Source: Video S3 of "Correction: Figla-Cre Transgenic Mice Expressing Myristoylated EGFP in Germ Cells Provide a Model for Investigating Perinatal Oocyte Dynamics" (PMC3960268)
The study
The authors made reporter mice in which Cre recombinase driven by the Figla promoter turns on membrane-bound (myristoylated) EGFP in germ cells. They film newborn ovaries kept in culture to follow oocytes around the time of birth. Figla encodes a transcription factor of germ cells.

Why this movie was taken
It shows the first day of culture of an ovary from a newborn Figla null mouse; a normal newborn ovary is shown in a separate movie (Video S1). Green is EGFP in germ cells (oocytes); red is membrane Tomato in somatic cells that have not undergone Cre recombination (the red marker is not named in the correction text; this is from knowledge of the reporter line). There is one panel. The printed clock runs from 0 to 1630 min over 164 frames, so about 10 min per frame. Scale bar 50 µm.

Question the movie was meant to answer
How do the green germ cells and the red somatic tissue behave in a Figla null ovary during the first day of culture?

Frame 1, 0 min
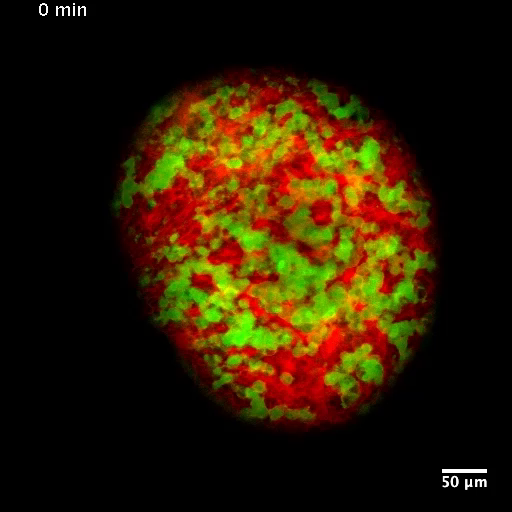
The newborn ovary begins culture with many germ cells still packed in nests and cords, before follicles have been laid out. Oocytes carry membrane EGFP because Figla-driven Cre has permanently recombined their reporter, whereas unrecombined somatic cells keep membrane Tomato. Since the mark is inherited at the DNA level, it should report germ cells for as long as they survive, even though these oocytes lack functional FIGLA.

In normal mouse ovaries around birth, nests break apart, many oocytes die, and survivors are each enclosed by flattened pregranulosa cells as primordial follicles. FIGLA, a transcription factor, drives oocyte genes including those for the zona pellucida; earlier work showed that without it the embryonic gonad develops normally, but primordial follicles do not form at birth and germ cells are lost within days (PMC1906760). This movie probes how that failure unfolds over a day.

At the start the germ cells are still abundant: rounded EGFP-positive cells, roughly 10–15 µm across, abut in irregular clusters throughout the visible ovary, with some lying singly. Tomato-positive somatic tissue runs between them in strands and islands. Mixed signal in places could be overlapping cells in depth or Tomato persisting after recombination. Yet the mutant may already be behind: bright EGFP covers about 40% of it, against about 65% of the normal newborn ovary at the start of Video S1. Imaged depth and display settings may differ between the two, so some earlier oocyte loss is possible but not shown.

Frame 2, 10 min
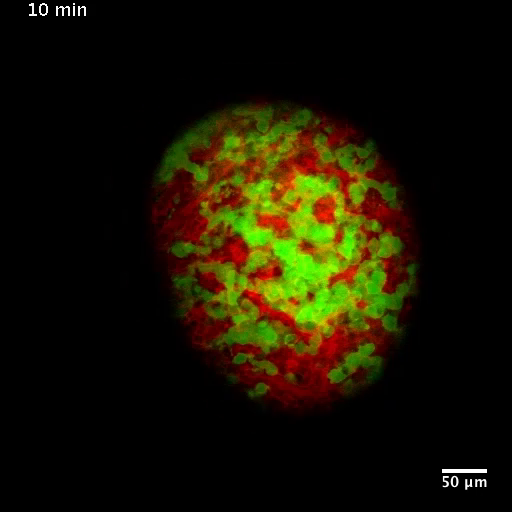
The ovary's nest architecture holds over these ten minutes. In the interior, the same Tomato-positive somatic islands, including the rounded one enclosed by oocytes, keep their arrangement and spacing, and the EGFP-positive germ cells around them are still clustered.

The visible outline narrows by roughly a sixth, and many peripheral oocytes drop from view. Because the interior landmarks stay at the same spacing to within about 2%, slightly closer along one axis and slightly farther apart along the other, this is probably a change in the depth imaged: the freshly placed ovary settles, tilts or is refocused, so that a smaller cap of a domed organ is seen. Tissue contraction would have drawn the landmarks together.

I would not read the missing rim cells as oocyte death: so many cells losing a stable membrane reporter within minutes, and mainly along the edge, is implausible. Nor does the brighter centre suggest new EGFP synthesis, which takes longer; those nests more likely lie closer to focus. Neither wholesale nest breakdown nor somatic cells invading the nests is visible yet.

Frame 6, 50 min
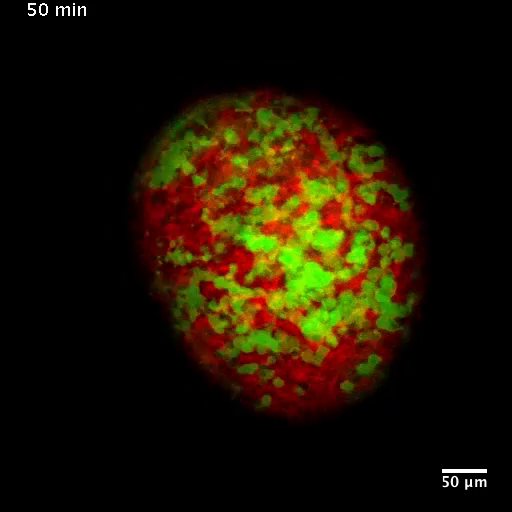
The ovary keeps its nest-and-cord plan through its first 50 minutes. The main Tomato-positive somatic islands hold their relative places, and EGFP-positive oocytes still crowd between them, so the mutant shows neither mass oocyte loss nor wholesale nest dispersal.

The visible section shrinks slightly to about 20–30 min, then widens past its 10-min extent, while the central islands spread only slightly. That reversal supports a settling organ crossing the focal plane over a lasting contraction. The central oocyte sheet now looks broken into smaller clumps, and the long somatic strand beneath it is less continuous. Somatic cells could be pushing between oocytes, but a deeper or shallower slice through the same cords would look similar.

Near one lateral edge, a small oocyte group turns granular by 50 min, with EGFP-positive specks beside it. These may be membrane fragments from dying oocytes, some perhaps damaged in dissection; comparable specks lay elsewhere at 10 min, so I cannot yet tie them to FIGLA loss.

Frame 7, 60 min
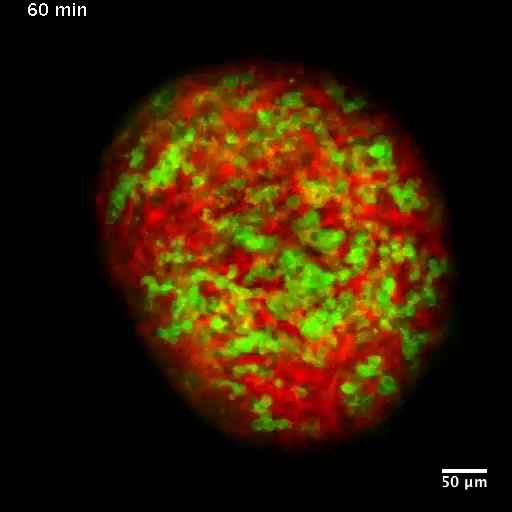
The oocytes and somatic cells stay where they were while the movie abruptly takes in more of the ovary. The visible outline widens by about a quarter in ten minutes, yet the central nests, the oblique somatic strand and the branching oocyte cord toward the side hold the same positions, with no measurable spreading or sideways shift. Real growth or swelling would have spread these landmarks apart, and a settling organ would probably have slid, so the microscope has most likely been refocused deeper into the domed organ.

EGFP-positive clusters now occupy the newly exposed rim, which supports the earlier reading that peripheral oocytes had left the imaged depth rather than died. Central nests look dimmer, with darker gaps, as expected from a deeper view; this is not evidence of EGFP loss or nest breakdown.

The granular lateral group persists as a row of small EGFP-positive bodies, and specks carrying both EGFP and Tomato still lie beside it, softened because this frame is blurred by compression. Since they survive the change of depth, they are not simply debris on the ovary's surface; fragments of a few dying oocytes remain possible.

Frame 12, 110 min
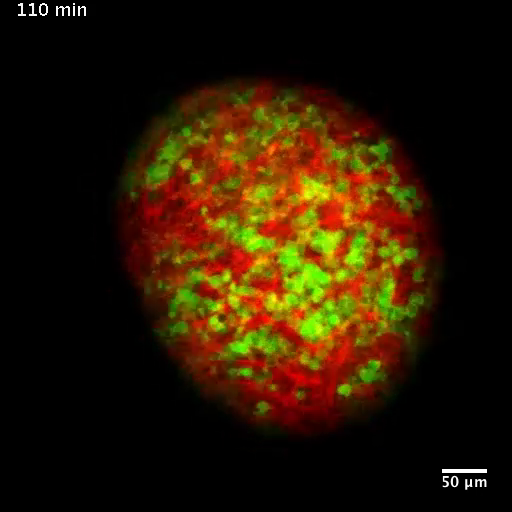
The oocyte nests and somatic cords stay in register for another 50 minutes, so the mutant ovary still shows no wholesale nest breakdown or mass oocyte loss. The visible outline narrows by nearly a tenth, gradually at first and then more sharply in the last ten minutes. The central oocyte sheet, the oblique Tomato-positive strand and even the small oocyte groups near the rim barely shift, whereas real contraction would have carried them inward. The plane has probably moved back to a shallower cut, reversing the change seen at 60 min.

That also fits the central nests brightening while peripheral oocytes fade or disappear, including most of a small cluster at one pole.

Many oocytes now look like separate round cells, one near the side as an EGFP ring around a dark interior. They could be losing contact with nest neighbours, but this appears with the depth change, so I would not call it nest breakdown. Somatic strands show no sustained advance into the nests.

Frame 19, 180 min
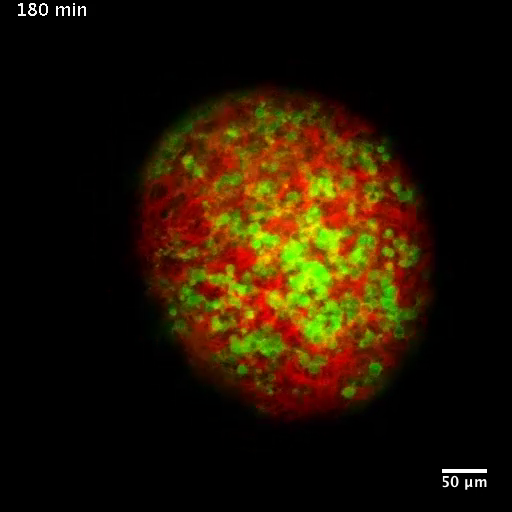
The oocytes and somatic cells in the centre still hold the nest-and-cord pattern at three hours, so the mutant shows no general nest breakdown. The large central nest and neighbouring Tomato-positive islands barely move while the outline draws in by nearly a tenth, by roughly 5–15 µm on every side; because the interior landmarks do not approach one another, a progressively shallower view of the domed ovary fits better than contraction.

On one flank, an EGFP-positive oocyte cluster turns patchy by about 130 min and is mostly gone by 160–180 min, while an oocyte pair just inward persists. Loss from focus is likeliest, but the granular fading leaves some oocyte death possible.

Below this cluster, dark rounded spaces about 10–15 µm across sharpen within Tomato-positive tissue from about 130–140 min. They could be vessel lumens, gaps left by dead cells, or unrecombined oocytes outlined by their own membrane Tomato. Centrally, more oocytes resolve as EGFP rims around dark interiors, as a membrane reporter should show, without visible dispersal.

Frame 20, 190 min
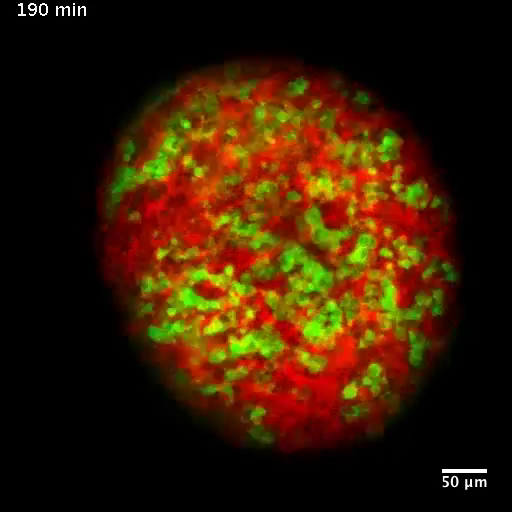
The oocytes stay in their nests while the optical section again takes in more of the ovary, as at 60 min. The outline widens by about a fifth in ten minutes, yet the ring-like central nest, the somatic island encircled by oocytes and a single oocyte near the lower pole hardly move. Swelling would have spread them apart, so the plane has probably shifted deeper by refocusing or settling.

The oocyte cluster that had faded by 160–180 min is bright again, just outward of the persisting pair. That argues against the oocyte death I had left open there: those germ cells had most likely slipped out of the plane. The dark rounded spaces below it are now largely replaced by Tomato-positive tissue, so they probably lie in a shallow layer; their identity remains unclear.

Centrally, the broad oocyte sheet now appears as narrower cords separated by darker tissue. This abrupt change fits a deeper slice through connected nests better than somatic cells dividing them within ten minutes.

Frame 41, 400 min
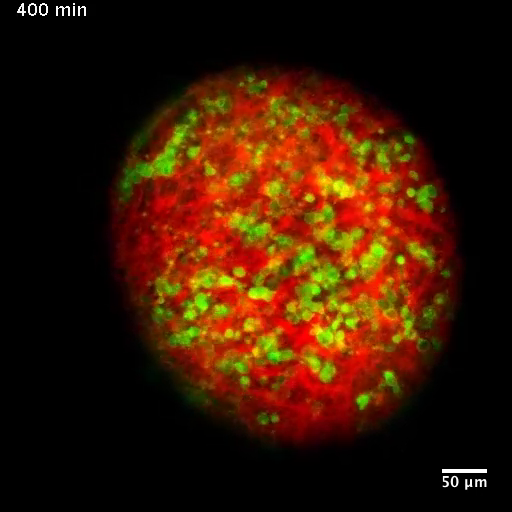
The oocytes are now separating from their nests, the first sustained nest breakdown in this ovary. Between 190 and about 300 min the large central nests loosen; by 400 min the curved cord and the ring-like nest have become small clumps and single round EGFP-positive cells, with Tomato-positive tissue in more of the gaps. The change is gradual and the outline narrows by only a few percent, so a jump in focal plane explains it less well than the earlier shifts, though slow drift in depth could contribute.

In normal ovaries, nests open as some oocytes die and pregranulosa cells push between the others; the same may be starting here. If so, losing FIGLA does not prevent separation, but these frames do not show follicles forming.

The lateral cord persists, so breakdown is uneven. Some rim clusters shrink or vanish, and a few oocytes become compact, bright spheres. These could be dying, but drift out of the plane or simple rounding after detachment remains possible.

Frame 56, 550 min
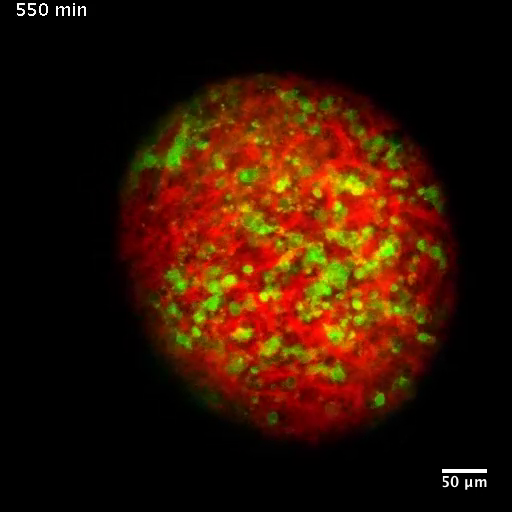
The oocytes keep separating, and some now appear to be breaking up. The loosening seen by 400 min continues slowly: a fused, elongated pair in the centre becomes smaller round bodies by 550 min, and the lateral cord, which had resisted breakdown, thins and fades at one end into granular signal. Small specks, well below oocyte size and often carrying both EGFP and Tomato, become more obvious from about 450–480 min among the central clumps and in the flanking Tomato-positive tissue.

These specks are probably membrane fragments of dying oocytes. Somatic cells may engulf some; in cultured normal ovaries, live imaging has also shown oocytes breaking into membrane-bound debris that surviving oocytes take up (PMC12796176). Neither is resolved here. In other work, FIGLA-null oocytes are lost soon after birth, but normal nests also shed oocytes, so this movie alone cannot assign the cause.

Breakdown remains uneven: one central group stays a compact clump and many whole oocytes persist. The interior shifts sideways almost as a unit, by about 10 µm, while the outline narrows slightly, so the ovary is probably rolling or drifting. That could remove some rim oocytes from view, including one of the pair at the lower pole. No follicle organisation is evident.

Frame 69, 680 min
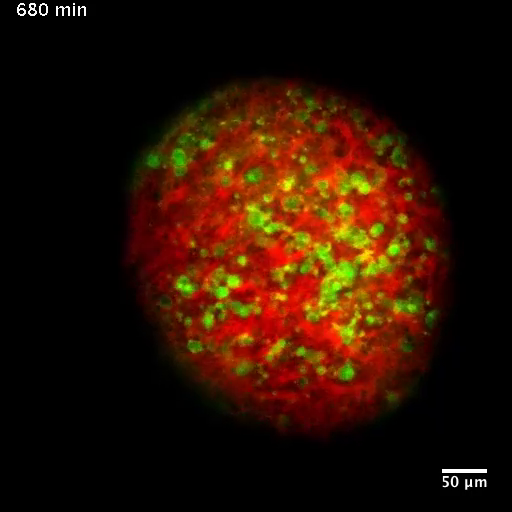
The lateral cord that was thinning at 550 min has now come apart, and its oocytes are more separate than the earlier fading suggested. By about 620–640 min it resolves into a few round EGFP-rimmed cells, so part of the cord's apparent decay was probably nest separation or a change of depth, not only death.

Elsewhere, individual oocytes probably are dying. A compact body in the interior carrying both EGFP and Tomato stays distinct until about 640 min, then dwindles to faint pieces by 680 min. Nearby EGFP-positive bodies toward the lower pole also shrink into smaller bits, while a large oocyte beside them stays intact. That selective change argues against focus alone; somatic cells may be clearing the remains, but engulfment is not resolved.

The largest central clump persists, and one lateral group briefly looks fused before showing separate cells again, so contact is not lost steadily everywhere. The interior drifts another 10 µm or so, which could explain the dimming lower-rim oocytes. Many whole oocytes survive, without recognisable follicles.

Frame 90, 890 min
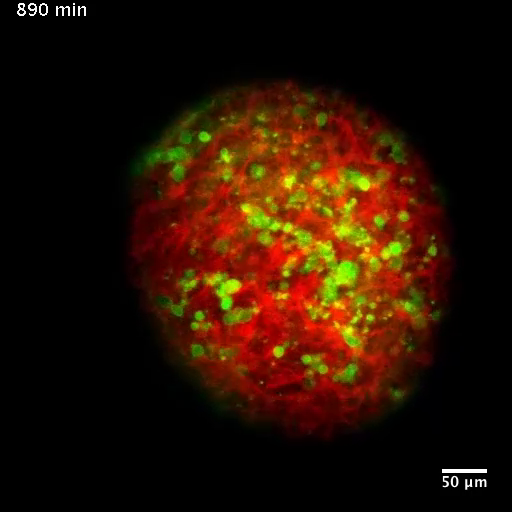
The oocytes continue to be lost one by one while the somatic framework stays put. The outline and Tomato-positive strands hardly move over these 210 minutes, so focal drift explains less of the change than before. EGFP brightens by about a tenth across the whole ovary within one frame at 730 min while Tomato does not change; that is an imaging step, not the oocytes making more reporter, and it makes later fading more telling.

A round EGFP-positive cell in the interior stays distinct to about 800 min, then shrinks and is gone by about 860 min. Nearby, a lateral pair breaks into smaller bodies, and clumps beside the largest nest increasingly become beads well below oocyte size. The large lower-pole oocyte that looked intact at 680 min is now dimmer and patchy. This resembles apoptotic fragmentation, but no death marker confirms it.

Two or three lateral oocytes draw together into one elongated mass by 860 min, then show a boundary again at 890 min. Contact or overlap fits better than cell fusion, and shows that detached germ cells still shift locally.

The largest clump persists, and bright whole oocytes remain, but somatic cells still form no recognisable follicles around them.

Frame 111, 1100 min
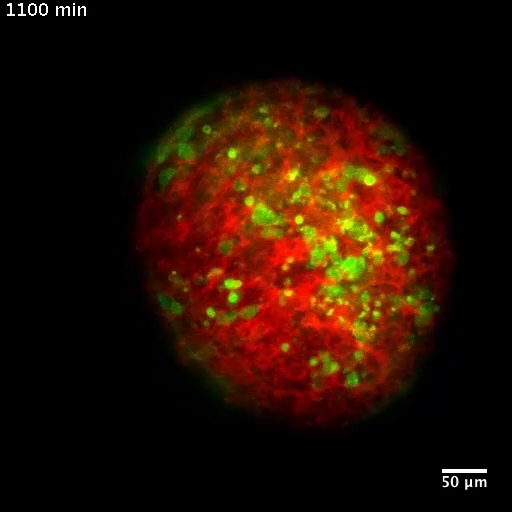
The ovary keeps losing oocytes, and by 1100 min much of its interior is Tomato-positive somatic tissue with only scattered germ cells. The lateral group shows a gradual sequence: its fused-looking mass separates by about 1030 min into a doublet and a round cell, while the elongated oocyte body beside it thins into a short chain of smaller pieces. A round oocyte toward the lower pole stays distinct until about 1030 min, then shrinks and dims by 1060–1100 min. The bright cells lateral to the largest clump also give way to smaller bodies. Shrinkage and beading at different times suggest cell-by-cell death, probably apoptosis, with debris cleared by neighbours.

The interior drifts by under 10 µm and one side narrows, so some oocytes lost there may simply have left the plane. Somatic membranes near the lower pole now outline rounded spaces, but these lack EGFP-positive oocytes at their centres, so I would not call them follicles. The largest clump still persists.

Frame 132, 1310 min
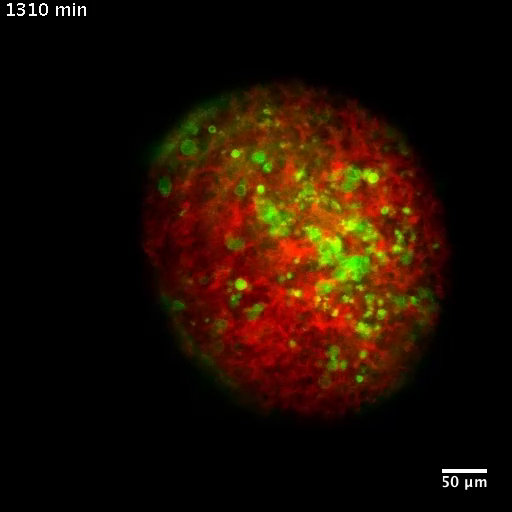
The ovary keeps losing oocytes piecemeal, though more slowly than before, and a core of germ cells holds out. In the lateral group, the doublet and round cell first loosen into three bodies by about 1170 min, then draw back together. By 1280 min one compact EGFP- and Tomato-positive sphere is left, with faint pieces beside it. The shrinkage and mixed signal suggest a dying cell or gathered remnants, perhaps inside a somatic cell, but coalescence and engulfment cannot be told apart here. Near the lower pole, an oocyte dwindles to a small bright bead, and its neighbours become smaller bodies.

Several EGFP-rimmed cells with dark interiors, 12–17 µm across, become clear from about 1200–1240 min, and a bright pair appears in the upper interior. Since the interior also drifts by up to about 10 µm, these are probably intact oocytes entering focus, so some earlier losses were likely depth changes too. The largest clump persists, and no follicle is recognisable around the isolated oocytes.

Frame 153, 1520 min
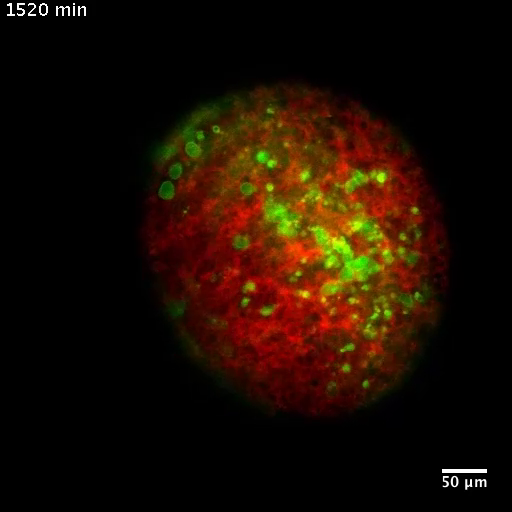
The ovary is still losing oocytes one at a time, and one compact body suggests how a late step can go. In the lateral group, the EGFP- and Tomato-positive sphere stays smooth and about 12 µm across for over two hours and is brightly EGFP-positive to 1450 min, then loses its round shape and about a third of its EGFP brightness by 1480 min. It does not vanish: a remnant about 10 µm across is left at 1520 min, with a smaller piece beside it. A slow condensed phase followed by abrupt break-up suits a dying oocyte, or its remains being degraded inside a neighbouring cell. Another compact sphere, in the upper interior, vanishes over the same 30 minutes; a slight depth change could contribute, but nearby rimmed oocytes stay clear.

Near the lower pole, a cluster of three bodies comes apart by about 1450 min into an elongated piece and small beads, and by 1520 min the elongated piece and one of these beads remain. A rounded oocyte beside the bright upper lateral sphere narrows.

Not every germ cell is failing: two isolated interior oocytes and the largest clump persist. Along one rim, ovoid EGFP-rimmed oocytes, about 18–22 µm long, become clearer, with a smaller one joining from about 1370 min, probably by entering focus. Somatic cells still form no recognisable follicles.

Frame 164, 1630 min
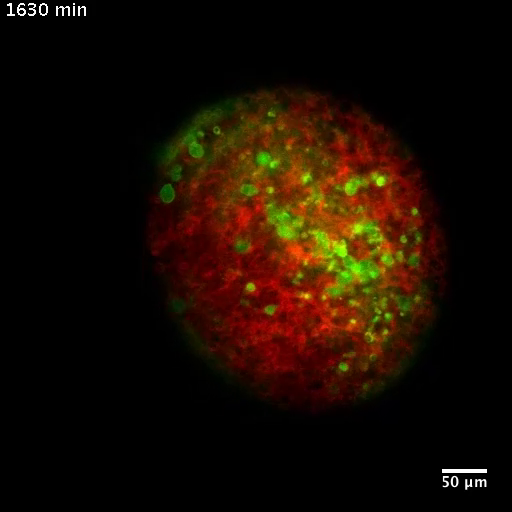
The ovary ends its first day still losing oocytes one by one, with no late wave of death. In the lateral group, the smaller EGFP-positive piece fades between about 1540 and 1610 min, while the remnant of the collapsed sphere, under 20 µm away, stays bright and rounds up again. Such selective loss suggests a fragment being cleared, and the rounded remnant shows that a compact, bright body need not be a healthy oocyte. Near the lower pole an elongated piece and a small bead also fade, but the outline shrinks slightly there, so they may have left the imaged depth. A rim oocyte becomes smaller and bilobed, through fragmentation or a different view.

The largest clump persists, its members looking rounder, and two isolated interior oocytes remain, one dimmer.

Over 27 hours, then, nests have opened unevenly and many germ cells have fragmented or vanished, while the Tomato-positive framework endures without forming recognisable follicles. That fits known FIGLA-null failure. The normal ovary in Video S1 opens its nests too but is still crowded with single EGFP-rimmed oocytes at 680 min, so the heavier thinning here is probably linked to losing FIGLA, although one ovary of each kind cannot prove it.

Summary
In normal newborn ovaries, germ cell nests open, many oocytes die, and pregranulosa cells enclose the survivors as primordial follicles. Earlier work showed that without FIGLA these follicles do not form and germ cells are lost within days of birth (PMC1906760). Here, Cre-recombined oocytes carry membrane EGFP, and unrecombined somatic cells keep membrane Tomato.

At 0 min, EGFP-positive oocytes fill nests and cords between Tomato-positive strands. Through 190 min the nests keep their plan, and the abrupt changes are probably shifts in the depth imaged, since interior landmarks hold their spacing. From 190 to 400 min the large nests loosen into small clumps and single round cells. From about 450 min, specks below oocyte size become more obvious, and up to 1630 min individual oocytes shrink, bead or vanish at different times, probably by apoptosis with clearance by neighbours. By 1100 min much of the visible ovary is somatic tissue. At 1630 min a central group, scattered interior oocytes and some rim oocytes remain, with no recognisable follicles.

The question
The movie answers this well for the course of events and partly for the cause. The EGFP-positive germ cells go from crowded nests (0 and 110 min) to separated clumps and single cells (400 min), then to sparse oocytes and small fragments (1100 and 1630 min). Bright EGFP covers about 39% of the visible ovary at 0 min, 28% at 190 min, 16% at 680 min and 11% at 1630 min. The Tomato-positive somatic tissue persists as a continuous framework, without visibly organising follicles around the survivors.

The normal ovary in Video S1 gives a partial control: its cover falls only from about 65% to 49% over 680 min, and it ends crowded with single EGFP-rimmed oocytes. Nest opening is thus shared, while the stronger thinning probably reflects FIGLA loss. The limits are one ovary of each kind, possibly different display settings, and a null ovary that was sparser from the start. The size of the decline is also uncertain: nested contour bands along the flanks suggest each frame combines several depths, and that depth range drifts. EGFP brightness steps up about a tenth at 730 min through imaging alone. Death is inferred from shape, since no death marker is present.

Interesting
First, survival is uneven: at 1630 min the main group lies centrally, while the lower pole is nearly empty. Neighbours or the medulla–cortex difference might protect some oocytes, or depth may mislead. Confidence is low to moderate. Whole-ovary z-stacks with tracking and cleaved caspase-3 or PARP staining would test it.

Second, compact bodies carry both EGFP and Tomato; one stayed smooth and about 12 µm across for roughly three hours, broke up by 1480 min and left a remnant about 10 µm across that rounded up again. Somatic cells may engulf dying oocytes, or surviving oocytes may take up the debris, as reported in cultured normal ovaries (PMC12796176); overlap in depth or residual Tomato in oocytes could look the same. Confidence is moderate for dying cells and low for engulfment by either cell type. High-resolution imaging with a somatic marker, a lysosomal dye and phagocytosis inhibitors could separate these.

Third, ovoid EGFP-rimmed rim oocytes, about 18–22 µm long, are clear late. Some oocytes may survive or grow without follicles, though entry into focus is likelier. Confidence is low. Volumetric size tracking, with laminin and FOXL2 staining for enclosure, would tell.

